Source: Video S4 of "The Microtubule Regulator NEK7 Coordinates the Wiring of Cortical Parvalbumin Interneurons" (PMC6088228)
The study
The authors ask how axons of mouse cortical interneurons develop, and test the role of NEK7, a kinase previously linked to microtubules in other cells, using a short hairpin RNA (shRNA) against it in culture and in vivo.

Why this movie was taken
It belongs to a set on growth cone behaviour. Primary cortical neurons from Nkx2-1Cre mouse embryos were transfected at 4 days in vitro with a Cre-dependent plasmid carrying an shRNA and mCherry, and filmed at 7 days. This film is most likely the control shRNA (against gfp or lacZ, absent in the mouse). Single panel: grey is mCherry, filling the axon and its growth cone; the red line is a drawn track of the axon's angle. Confocal Z projections, 20× objective, 2.5 min apart according to the methods, recorded for 1 hr; this file has 19 frames. No clock or scale bar is visible.

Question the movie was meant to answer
How do the position, shape and direction of the growth cone and axon tip behave over time in this condition?

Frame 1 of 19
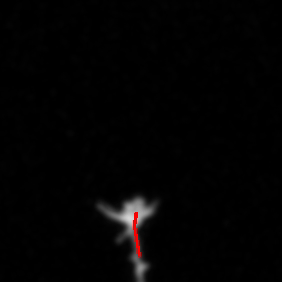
This is the growing tip of a cortical interneuron's axon, seen because cytosolic mCherry fills it, so signal reports cell volume and not the cytoskeleton itself. In growth cones generally, actin polymerises at the front to push out filopodia and lamellipodia, myosin-driven flow pulls it back, and adhesion converts part of that cycle into forward pull. Microtubules bundled in the shaft splay into the central domain; those that persist on one side help decide which way the axon extends. NEK7, a kinase linked to microtubules in other cells, could act at that step. This cell probably carries the control shRNA, so it should show how an axon advances and steers with NEK7 intact.

The growth cone is now broad and spread, a shape suited to sampling several directions. Two long processes, probably filopodia or filopodia-like bundles, reach out from opposite sides of a thick, lobed centre, and a fainter short one projects from the neck. The thin shaft behind swells into a small varicosity, perhaps cargo or an earlier growth cone site. The drawn track runs nearly straight into the centre with a slight bend, so the axon has not yet committed to either side process. One frame cannot say whether the tip is advancing or paused.

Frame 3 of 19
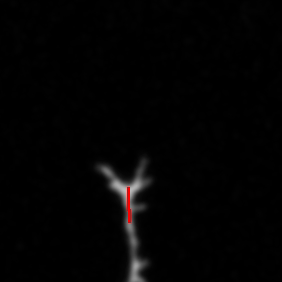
The axon is advancing: over about 5 min its growth cone moved forward while the swelling behind stayed nearly in place, so the shaft between them lengthened. The growth cone first pushed its bulk toward one side, tilting the axis, while a long process extended on the other. It then resolved into a fork with two arms of similar thickness, and the axis straightened. That early lean was therefore not a lasting turn.

The thick centre has narrowed into a neck behind the fork, consistent with consolidation, in which microtubules in other neurons bundle as the actin-rich margins withdraw. The cytosolic mCherry cannot show this directly. The earlier neck process has gone, and a short one now projects from the opposite side, perhaps new or the remnant of the long process.

The swelling's fixed position and side projection make moving cargo less likely and an adhesive or former growth cone site more plausible. Neither arm of the fork yet dominates.

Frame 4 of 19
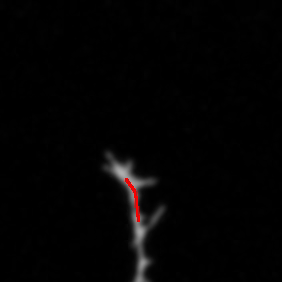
The growth cone is now choosing between its two arms. Over about 2.5 min one arm became the new centre: it thickened, pushed its tip forward and put out several short processes. The opposite arm lost its forward-pointing extension and is now a thin process lying almost crosswise to the shaft. The fork point itself barely advanced, so the axon's end bends into the winning arm, as the newly angled track shows. This is steering by unequal growth of arms. In other neurons, microtubules and adhesion stabilise the favoured side while actin on the other withdraws; that probably applies here, but mCherry shows only where the cell's volume went.

The neck is still active. A longer oblique process now leaves the shaft beside a new thickening, clearly behind the earlier short one. The fork and the varicosity did not slip rearward, so this is more likely a fresh protrusion than the old one displaced. The thin losing arm persists, so the turn could still reverse.

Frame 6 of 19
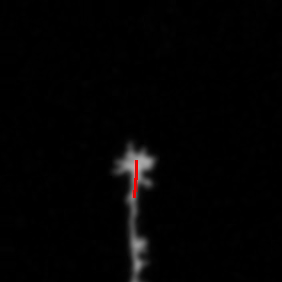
The axon abandoned its turn within about 5 min and went back to growing nearly straight. First, a thick, tapered process shot forward from between the two arms, probably from a short protrusion on the favoured arm, while that arm shrank to thin remnants. By 2.5 min later the long process had been replaced by a broad, lobed growth cone centred over the lower part of that process. Its furthest tip had pulled back, but the bulk had advanced and the narrow shaft behind had lengthened. My earlier "winning arm" was therefore only a temporary lean.

This looks like exploration, then partial withdrawal with spreading: probably actin-driven extension followed by engorgement as cytoplasm, and perhaps microtubules, filled the new territory. mCherry cannot separate these.

The oblique shaft process disappeared within the first 2.5 min, leaving smooth shaft. A swelling then appeared on the same side, but about halfway between the old process base and the varicosity, so it is probably a new local protrusion or a passing bulge of cytoplasm and not what remained of that process.

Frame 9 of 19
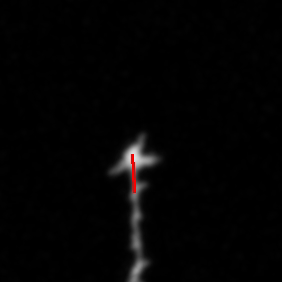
The growth cone ran a full cycle of spreading, surging and contracting, for little net advance. It first opened into a fan with several filopodia-like processes, then its broad body pushed forward over about 2.5 min. In the next 2.5 min that sheet drew back into a compact, brighter centre with three tapered processes. The brighter mCherry probably means cytoplasm gathered into a thicker centre.

The forward and side processes largely outlasted the sheet between them, which would fit adhesion at those points while myosin contraction pulled in weaker areas. The rear-pointing process reaches beyond the former sheet edge, so protrusion continued during contraction. The axis swung slightly one way, then back, with no lasting turn.

The shaft's side swelling vanished within the first 2.5 min, so it was transient, whereas the varicosity stayed put. The shaft now looks faintly beaded, perhaps from returning cytoplasm or lost tension. A short neck process persists behind the cone.

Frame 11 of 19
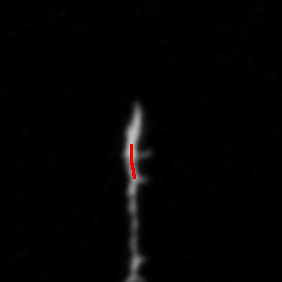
The growth cone broke its stall by turning its forward process into the new leading end. Within 2.5 min that process lengthened sharply and hooked to one side, while the rear-pointing process withdrew and the opposite one shrank to short stubs. By 2.5 min later the hook had given way to a thick, nearly straight, tapered tip. Its length along the curve was similar, so it probably swung into line rather than retracting and regrowing.

The mCherry-filled volume has moved out of the old centre into this process, so the cone is now a slender spear. This resembles the earlier surge and engorgement, probably actin-led extension followed by cytoplasm and perhaps microtubules. The shaft dimmed by about a fifth as the spear filled, which fits cytoplasm passing forward.

The shaft was wavier during the hook than during the earlier contraction, and partly straightened afterwards, so its shape gives no clear reading of tension. On one flank a thin process still stands where the broad side process had been, so that site may be adherent, whereas the rear-pointing side let go. The neck process behind it lengthened during the hook and then shortened without leaving its place. Once more, a sideways probe did not become a turn.

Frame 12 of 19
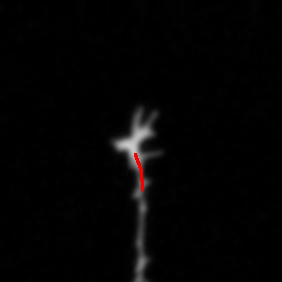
The axon stopped surging and returned to sampling: within 2.5 min its slender spear opened into a branched growth cone. A thick lobe now extends to one side, while a second lobe slants forward on the other and carries two thin, filopodia-like processes. The furthest tip sits slightly further back and the bulk lies nearer the shaft, so volume went sideways rather than forward. Actin-driven protrusion probably restarted along the flanks as the spear lost its lead. Unlike the earlier engorgement, this spreading brought no clear advance.

The thin side process kept its place along the axon and lengthened, so that site can still protrude and may be adherent. The neck keeps a short stub and gains a small bulge opposite, while the varicosity stays put along the axon.

The track now leans toward the thick lobe, but earlier leans reversed, so this is not yet a turn. The whole axon's small sideways shift may be drift.

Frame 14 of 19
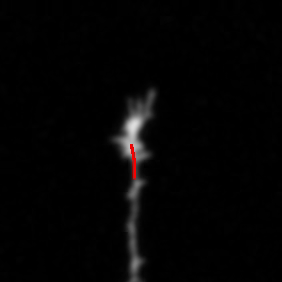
The axon rejected the sideways lean and moved its growth cone's bulk forward again. Over the first 2.5 min the cone spread into an arrowhead-shaped sheet, and the thick side lobe gave way to a flatter margin with one long, thin process. The axis straightened, but the front barely advanced.

By 2.5 min later that process had shortened sharply, and mCherry had concentrated in a compact body ahead of a narrow waist. Three forward processes now lead, the longest well beyond the earlier front. Cytoplasm probably flowed into the favoured front as contraction drew in the sheet; the fainter skirt behind the waist may be consolidating into shaft, though mCherry cannot show microtubules entering.

The opposite side process changed angle and shortened but kept its approximate base, supporting a persistent protrusive or adherent site. The neck stub and bulge also stayed put. The shaft became wavy again as the tip advanced, so a straight shaft does not mark forward pull.

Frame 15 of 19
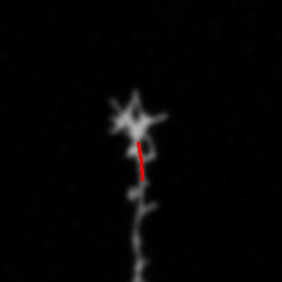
The growth cone held its ground and reopened, while the skirt behind it probably became new shaft. Within 2.5 min the compact body spread into a star. Two thick arms now converge on a forward point around a dim gap, with thin processes to either side. mCherry in the centre dimmed, consistent with cytoplasm moving into the arms. The front is no further ahead, so volume was redistributed without advance. The long forward process may have swung sideways to become one of the side processes, or retracted.

Behind the waist, the skirt shrank to a narrow shaft, a knob and a thin loop, strengthening the consolidation idea. The loop starts where the rear side process stood, so it may be the surviving rim of a withdrawn sheet or that process bent against the cone; a projection cannot show true contact.

The neck bulge rounded into a knob and its stub nearly vanished. A new process appeared just behind, on axon that the growth cone itself had occupied about 30 min earlier, so shaft that consolidated long ago can still protrude. The shaft kinks at its base. The axis barely changed, and the varicosity remains in place.

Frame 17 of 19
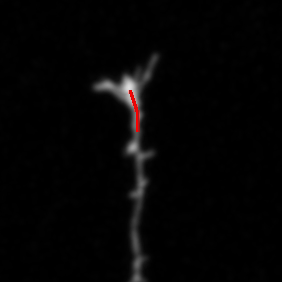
The axon made its largest single step so far: the growth cone reorganised for about 2.5 min with little advance, then moved its bulk forward to roughly where its leading tips had been. First the two converging arms separated, opening the gap. One arm thickened and lengthened obliquely through its outer tip, the former forward point probably remained as a shorter process near that arm's base, and the other arm shrank to a blunt lobe, while mCherry concentrated again in the centre. Then the bright body surged ahead, by about twice the larger earlier steps, probably as cytoplasm and perhaps microtubules filled territory that actin-driven processes had already explored.

A narrow shaft now separates the cone from the knob and side process that nearly held their places. This strengthens the idea that the old skirt consolidated into axon. The loop opened into that side process, which favours a bent process over an intact sheet rim, though a broken rim could look similar. The process on the older shaft withdrew within 2.5 min, so it was only a brief probe, and the older neck knob shrank.

The axis bends toward a thick side arm, but a long thin process leads on the opposite flank, so the direction remains contested.

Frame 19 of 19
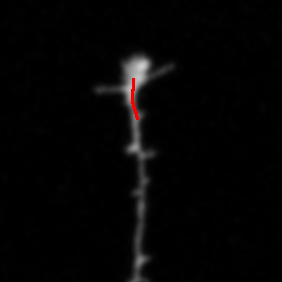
The axon dropped its sideways lean and ended the film with another nearly straight advance. First the growth cone spread into a broad sheet: the thick side arm shrank to a faint stub, its volume probably drawn into the body, while the sheet extended toward the forward process on the opposite flank. Within the next 2.5 min the bulk surged to about where that process had led earlier, with mCherry concentrated at the front. Cytoplasm probably again filled explored ground. Two thin processes now flank the cone, either re-extended or swung outward, so sampling continues.

The narrowing base is extending the young shaft, where a new process rose and largely withdrew. The knob and side process behind barely moved. The shaft straightened during this advance, so its waviness is an unreliable guide to pull.

Across the film, probing and brief leans average into stop-and-go, nearly straight growth. That suits a control cell, but NEK7's role needs the knockdown comparison.

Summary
An interneuron axon grows as its growth cone, probably driven by actin, probes ahead and sideways; cytoplasm and perhaps microtubules then fill one explored region, and the rear narrows into shaft. Cytosolic mCherry shows only where cell volume goes. At 0 min the cone was broad with opposed processes. It made about a third of its net advance in the first 12.5 min, forking and leaning toward one arm before returning to a nearly straight course. From 12.5 to 20 min it spread, surged and contracted for little net gain. A forward process hooked sideways at 22.5 min and had become a straight spear by 25 min. The cone branched again at 27.5 min, gathered its bulk forward by 32.5 min and opened into a star at 35 min. Two further surges, ending at 40 and 45 min, carried the bulk to where processes had led; the first, in one interval, made almost a quarter of the film's net advance. The varicosity held its place along the axon while the shaft ahead lengthened, so this was real elongation and not drift. Times assume 2.5 min per frame, giving 45 min; if the 19 frames instead span the stated hour, intervals are nearer 3.3 min.

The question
In this presumed control, the growth cone advances in steps, changes shape between almost every pair of frames, and keeps a nearly straight average course. Position: it moves well ahead of the fixed varicosity (frames 1, 6, 19), with about 36% of net advance in frames 1–6, 28% in frames 6–16 and 36% in frames 16–19. Shape: it alternates between spread or branched forms (1, 6, 12, 15), a spear (11) and a compact body (14, 19). Direction: leans of about 20–30° at frames 2, 4–5, 12 and 17 were all toward the same flank and all reversed within about 5 min; the sideways hook at frame 10 hardly moved the axis. The bend between the two halves of the drawn track averages about 10° here, against about 20° in each of the two companion films. That fits the authors' report of larger turning angles after NEK7 depletion at similar growth speed. However, they also report rescue by mouse NEK7, so single axons of inferred identity cannot establish the effect: one companion should be the rescue, yet neither looks as straight as this one. The movie answers clearly for this one axon, but only partly for the condition. There is no scale bar or replicate.

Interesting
1. The shaft keeps small knobs and side processes where the growth cone had been. A neck process site lasts from 12.5 to 45 min and the pair behind the cone from 35 to 45 min, whereas another shaft process, at 35 min, was gone by the next frame. The lasting ones may be adhesive pause sites that later form branches or boutons. Persistence is clear, fate a guess: developing GABAergic axons form many transient boutons (PMC3512030), and in hippocampal neurons filopodial branches last while those from growth cone splitting tend to collapse (PMC8714070). Test: film for hours with adhesion and presynaptic markers.

2. The bulk repeatedly moved into ground that thin processes had reached earlier (frames 5–6, 14–17, 17–19). Probes may select where microtubules enter; in other growth cones, the orientation of single peripheral microtubules often predicts the direction of growth (PMC4485311). I am fairly sure of the order, but a forward-moving cone must cross ground its own forward processes reached, and many side probes (2, 10, 13) were never filled. Test: image EB3 and an actin reporter together, then dampen microtubule dynamics at low drug dose.

3. Leans reversed and the heading recovered, although the larger leans favoured one flank. The shaft's microtubule bundle may act as directional memory, though chance averaging or a substrate cue could look the same. Confidence is low from one cell. Test: compare turning-angle correlations across many axons with simulated random leans, on uniform substrate, with and without NEK7 knockdown.

